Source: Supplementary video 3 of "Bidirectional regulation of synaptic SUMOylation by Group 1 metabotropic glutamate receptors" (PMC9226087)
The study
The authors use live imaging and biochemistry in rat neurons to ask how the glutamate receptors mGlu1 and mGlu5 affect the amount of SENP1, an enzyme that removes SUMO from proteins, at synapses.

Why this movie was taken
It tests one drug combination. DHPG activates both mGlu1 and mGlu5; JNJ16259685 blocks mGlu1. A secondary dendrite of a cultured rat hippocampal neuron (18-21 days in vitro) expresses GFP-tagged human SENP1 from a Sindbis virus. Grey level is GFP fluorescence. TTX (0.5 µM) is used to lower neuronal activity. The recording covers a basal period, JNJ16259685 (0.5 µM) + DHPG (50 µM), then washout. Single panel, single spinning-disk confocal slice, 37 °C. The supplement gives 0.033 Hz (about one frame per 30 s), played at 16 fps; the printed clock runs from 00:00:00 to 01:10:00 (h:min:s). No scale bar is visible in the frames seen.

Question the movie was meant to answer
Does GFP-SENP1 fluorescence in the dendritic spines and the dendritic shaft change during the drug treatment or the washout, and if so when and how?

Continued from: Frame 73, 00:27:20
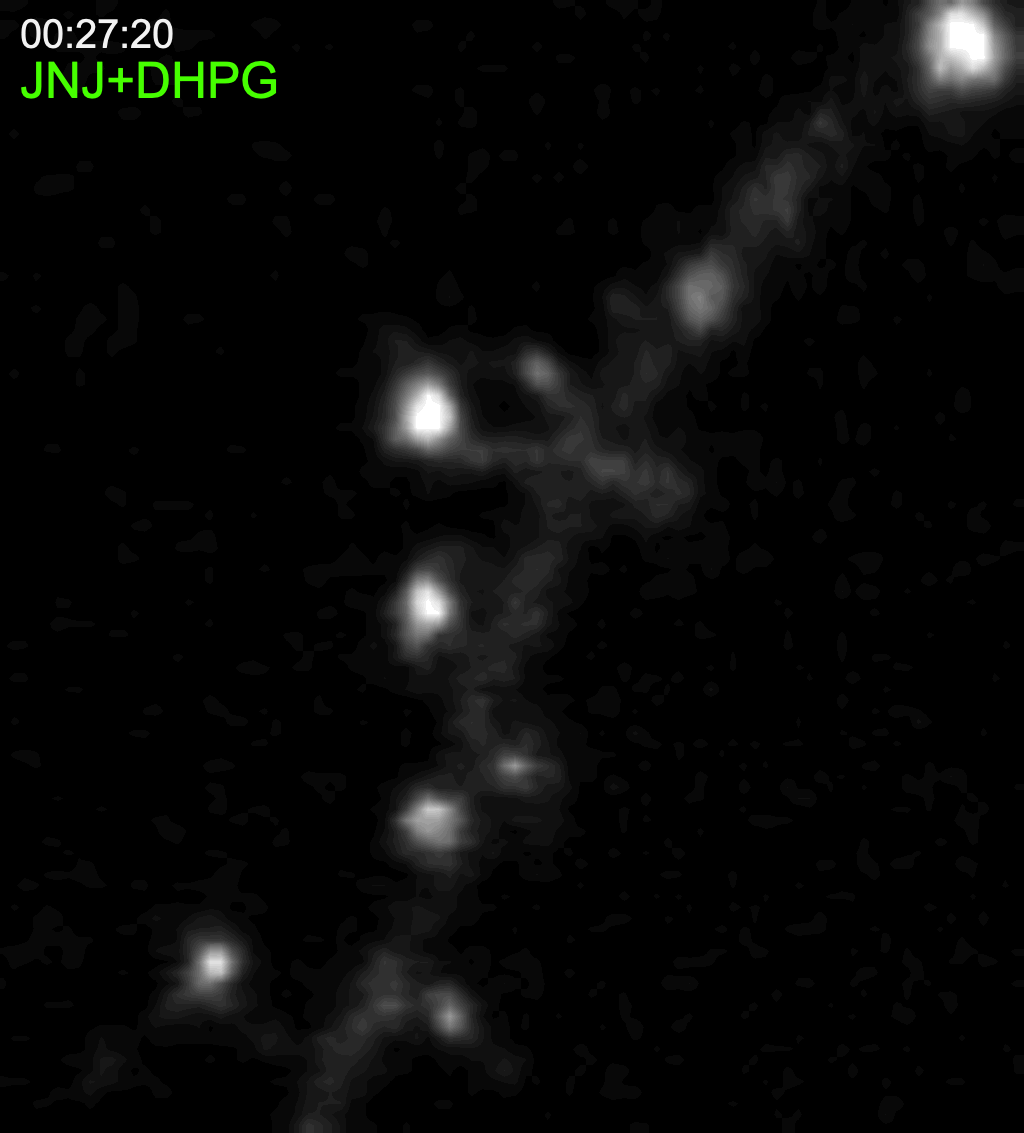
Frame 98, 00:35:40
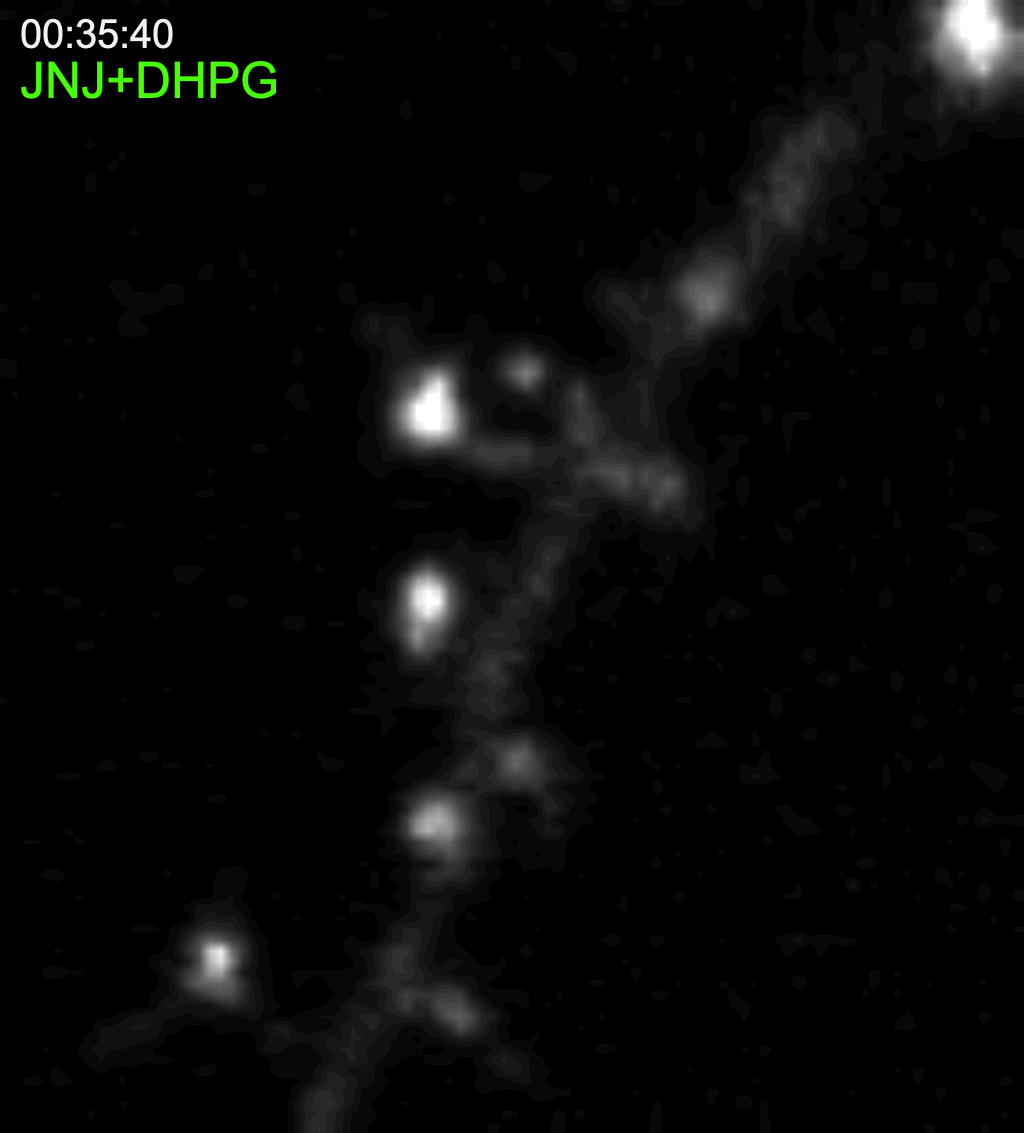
The large spines still hold their GFP-SENP1 about 26 minutes into mGlu5-biased stimulation, while the shaft neither fills nor empties clearly. The near-saturated head and the second head stay bright, the latter's notch closing into a compact core with a dimmer tail, and the head beside the lower shaft keeps its usual range. The isolated head farther down and the small spine at the lower shaft are slightly brighter than at the start of this interval. The duration matters: slower exit with unchanged entry should have had time to raise spine content, and a slow gain in only some spines would be a weak or uneven version of that, with saturation hiding part of any rise in the largest head.

Two dim protrusions on the upper dendrite change position. The small spine between the long-necked head and the shaft goes from an oblique stub pointing at the shaft to a rounder, separate head slightly closer to the large head, much where it lay early in the drug period. The short protrusion on the opposite side of the shaft swings from nearly square to the dendrite toward a slant along it. The large heads do not make these shifts, so whole-dendrite drift is unlikely; actin-driven motility, or a local tilt that takes necks out of the slice, could explain both. The small spine's signal does not grow, so this looks like repositioning rather than SENP1 recruitment.

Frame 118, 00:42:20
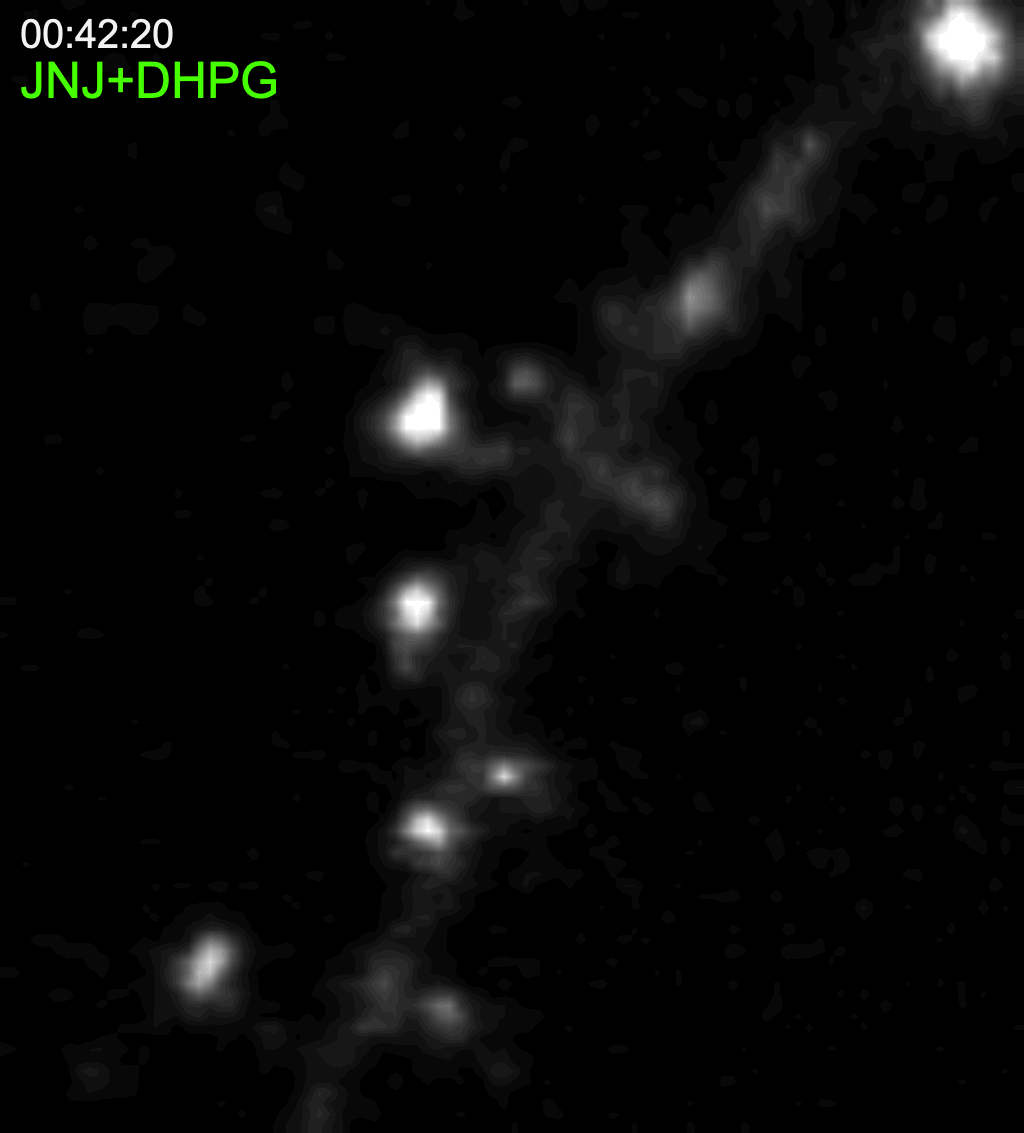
The neuron concentrates more GFP-SENP1 in the small spine at the lower shaft, about 32 minutes into mGlu5-biased stimulation, while the other spines stay near their levels. Its core flickers, weakening near 41 minutes, but it averages about a quarter brighter by the end of the interval than at its start, and about twice its level just before the drugs. The head across the shaft from it also finishes brighter and more compact, yet stays within its usual range.

Slower SENP1 exit would concentrate enzyme in small heads like this one, where a gain is not hidden by saturation. The signal tightens as well as brightens: its core doubles while the whole spine gains only about a quarter. Some of the rise is therefore probably enzyme gathering into a compact head, or that head turning into the slice, rather than net entry. The gain began in the basal period and has climbed gradually, so its timing does not single out mGlu5.

The small spine near the long-necked head remains mostly separate from the shaft without gaining signal. The second head's tail again fades and returns.

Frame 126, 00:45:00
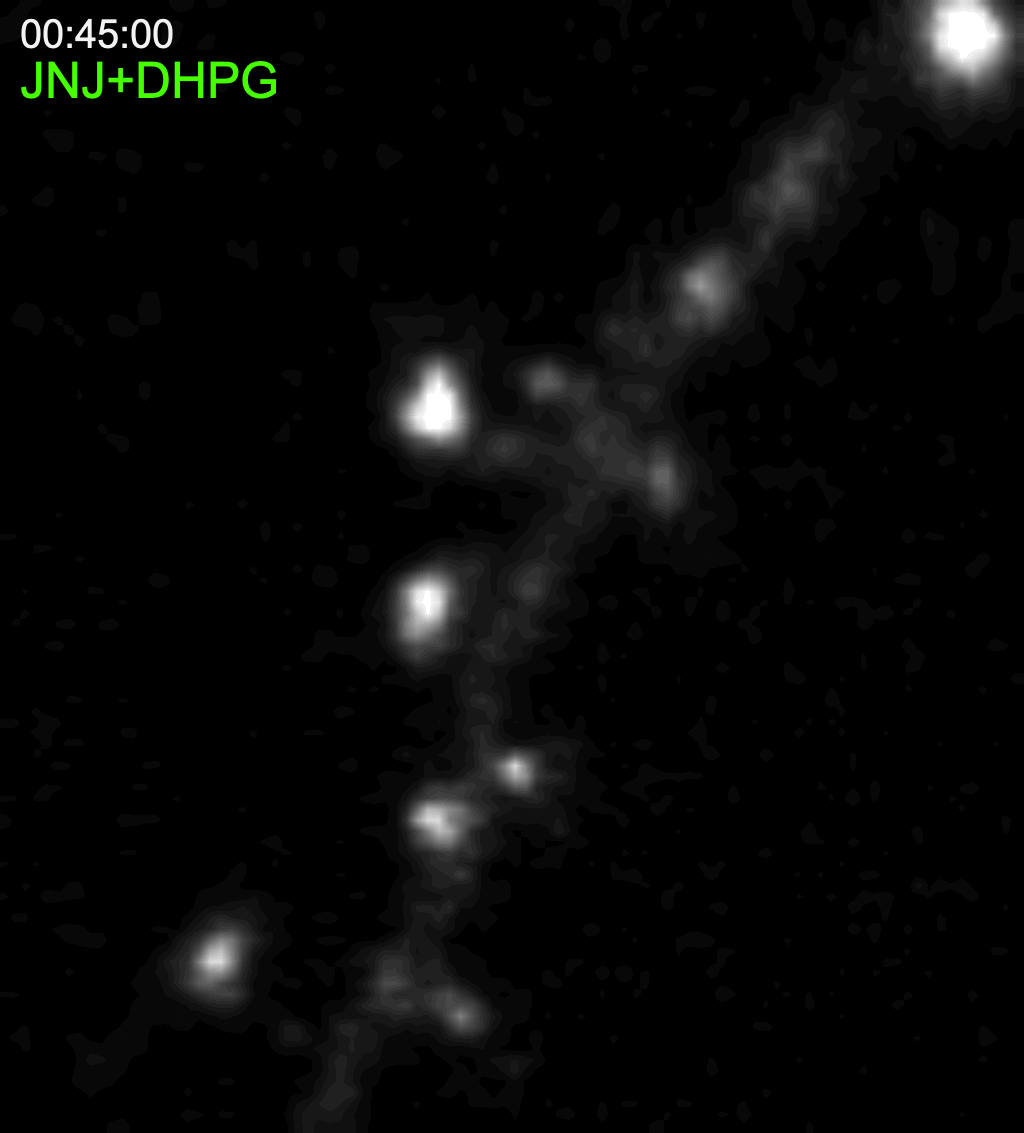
The spines hold their GFP-SENP1 at about 35 minutes of mGlu5-biased stimulation, and the gain in the small spine at the lower shaft persists without growing further. That spine loses its sharp point within 20 seconds, stays more diffuse until about 44 minutes, then sharpens again, but on average it stays about twice as bright at its core as before the drugs. Focus, small spine movements or noise can explain the flicker; a level that lasts through it is more consistent with enzyme held in a compact head. The head across from it ends broader and somewhat less intense, so the two neighbours do not change together.

The short protrusion across the shaft from the long-necked head ends with its signal gathered into a compact spot at the tip, after lying mostly as a diffuse streak. Enzyme may be collecting in a small head, or that head may have turned into the slice; the spot is too new to tell. The small spine near the long-necked head now shows a faint link to the shaft, so its earlier separation probably reflected a neck out of focus.

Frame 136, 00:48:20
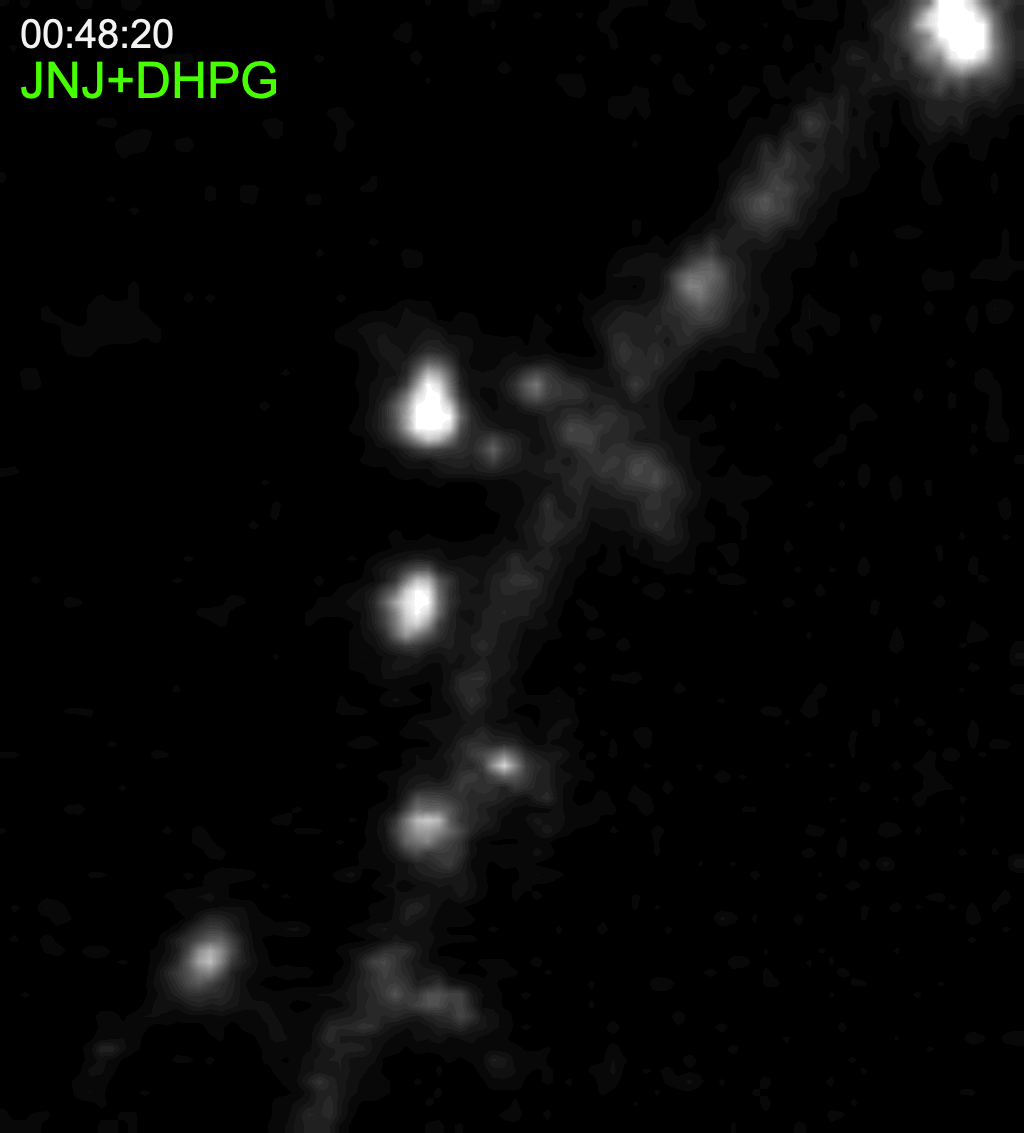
The two largest spines gain a little more GFP-SENP1 about 38 minutes into mGlu5-biased stimulation, while the shaft pool remains dim and patchy. The second large head rises by nearly a tenth and its bright core widens; the near-saturated head also widens slightly, the only way a gain there can still show. The sharp small spine at the lower shaft dims, broadens and sharpens again around the raised level it already had. Continued retention under mGlu5 could do this, but so could a better focal plane through these heads.

The short protrusion across the shaft from the long-necked head loses its compact tip spot within 40 seconds. A weaker patch comes and goes there before the signal ends diffuse, so the earlier spot was probably a tip passing through the focal plane, not lasting SENP1 recruitment.

The neck of the near-saturated spine now shows a faint bead beside the head, visible in much the same place since about 45:40. Enzyme may be held locally in the neck, or that segment may simply lie best in focus. The bead alone is not evidence of net SENP1 entry or exit; washout is the more informative test.

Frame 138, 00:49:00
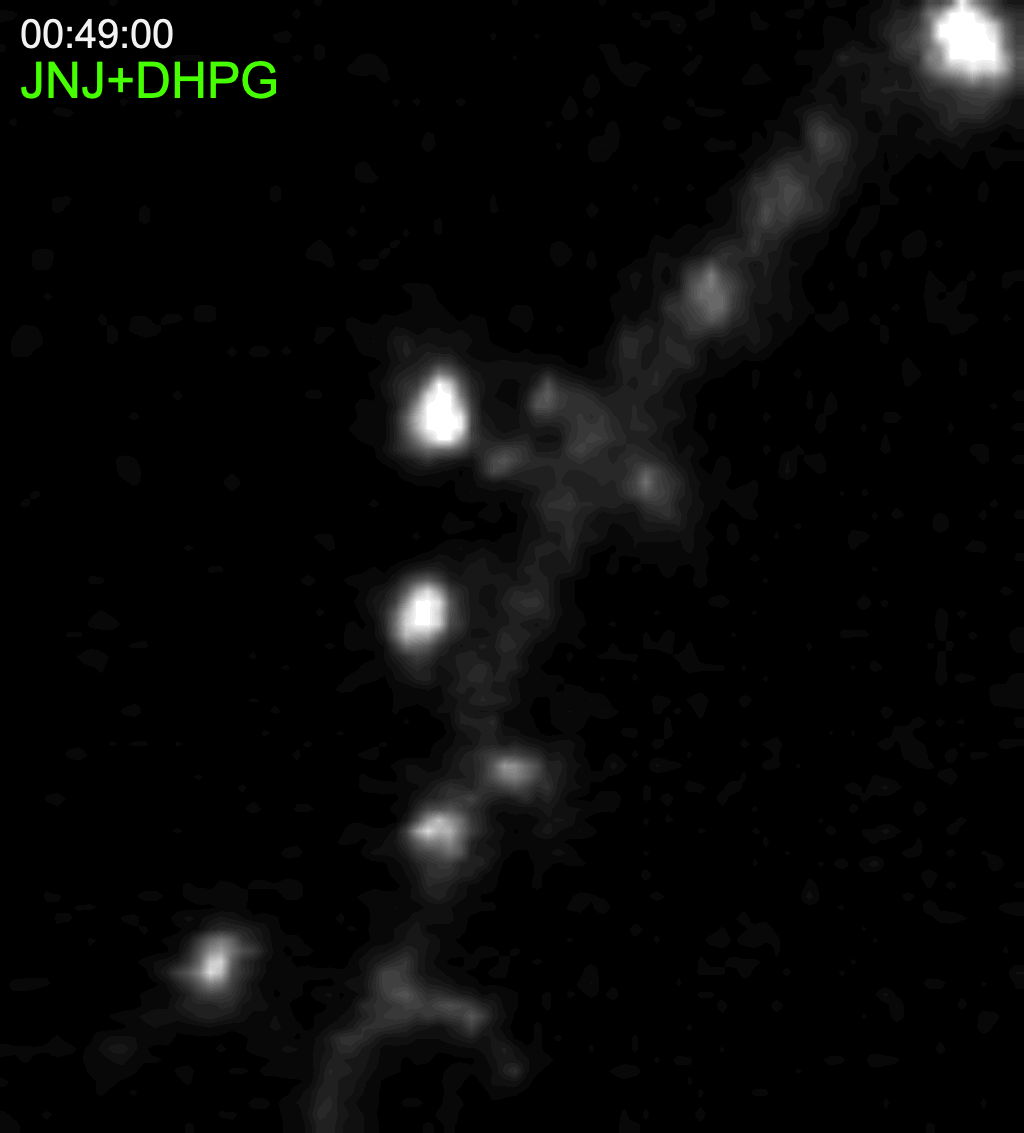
The spines neither gain nor lose GFP-SENP1 over these 40 seconds, about 39 minutes into mGlu5-biased stimulation. Heads and shaft shift together by a small amount, which is drift rather than spine motility, and the shaft keeps its dim, patchy pool. The small spine at the lower shaft broadens and dims from its sharp point, again within its usual flicker.

The short protrusion across the shaft from the long-necked head regains a faint tip spot after being diffuse 20 seconds earlier. Its return supports a real small head crossing the focal plane, rather than SENP1 being recruited and released each time. The neck bead beside the near-saturated head likewise stays but stretches along the neck, so the enzyme there is probably not held at one fixed point. Farther down, a thin side protrusion shows a more continuous signal out to its tip; the tip was already faintly visible, so this is better focus or modest filling rather than outgrowth.

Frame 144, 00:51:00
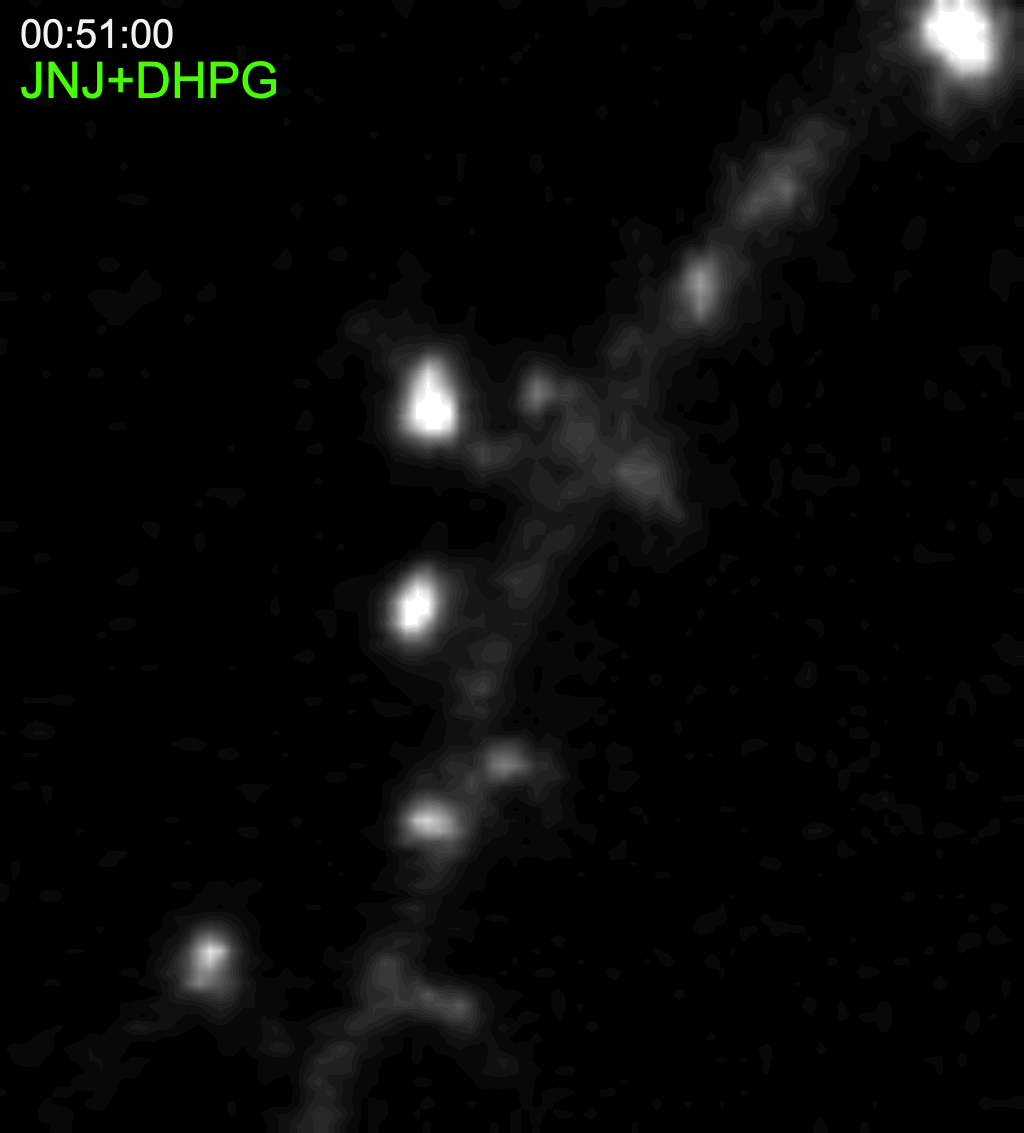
The spines again hold their GFP-SENP1 without clear gain or loss, now about 41 minutes into mGlu5-biased stimulation, and the shaft keeps its dim, patchy pool. Entry and exit are probably still near balance. The whole dendrite shifts slightly together, so the spines are not moving on their own.

The neck of the near-saturated spine loses its bead: the spot is distinct until about 49:40, then spreads and stays faint. This weakens the idea of enzyme held at a fixed site in the neck. The bead's enzyme could have dispersed along the neck or entered the head, where saturation would hide so small an addition, but the neck leaving the focal plane is at least as likely. The thin lower side protrusion also loses its outer tip, and the tip spot across the shaft turns diffuse again. These dim, thin parts seem to be near the detection limit, so their changes say little about SENP1 retention.

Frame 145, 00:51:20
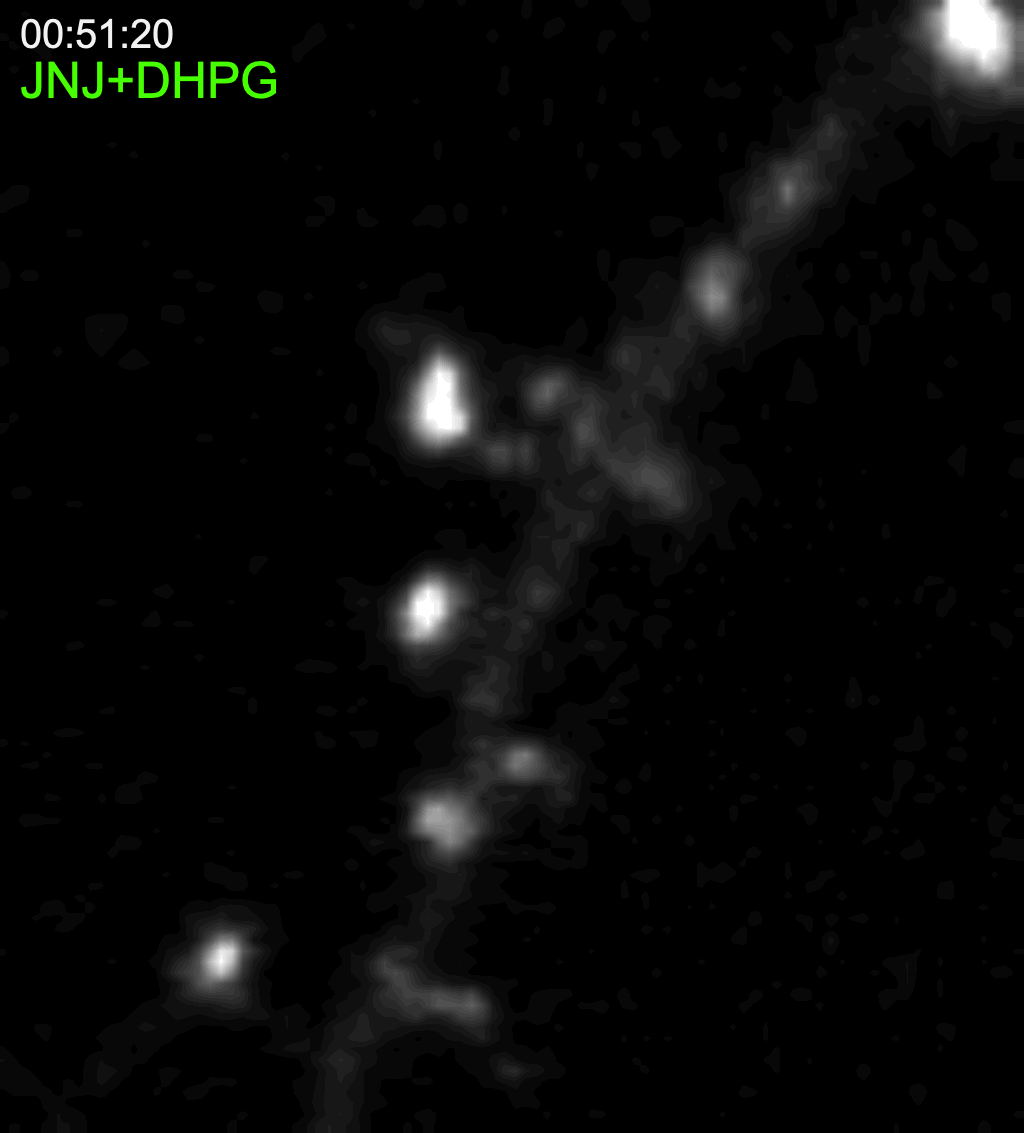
The spines and shaft show no net gain or loss of GFP-SENP1 over these 20 seconds, about 41 minutes into mGlu5-biased stimulation. The whole dendrite shifts sideways together, which is drift rather than spine motility. The head beside the lower shaft becomes dimmer and broader and the isolated head farther down tightens, but both stay within their usual flicker. Such opposite changes do not suggest a shared response to the receptor.

The neck of the near-saturated spine again shows faint patches, now two close together beside the head, and a weak tip spot returns beyond the thin lower side protrusion. Reappearance this soon makes it less likely that the neck's enzyme had dispersed or entered the head, as the last note allowed. These thin parts more probably hover at the edge of focus and detection, so they do not report SENP1 traffic.

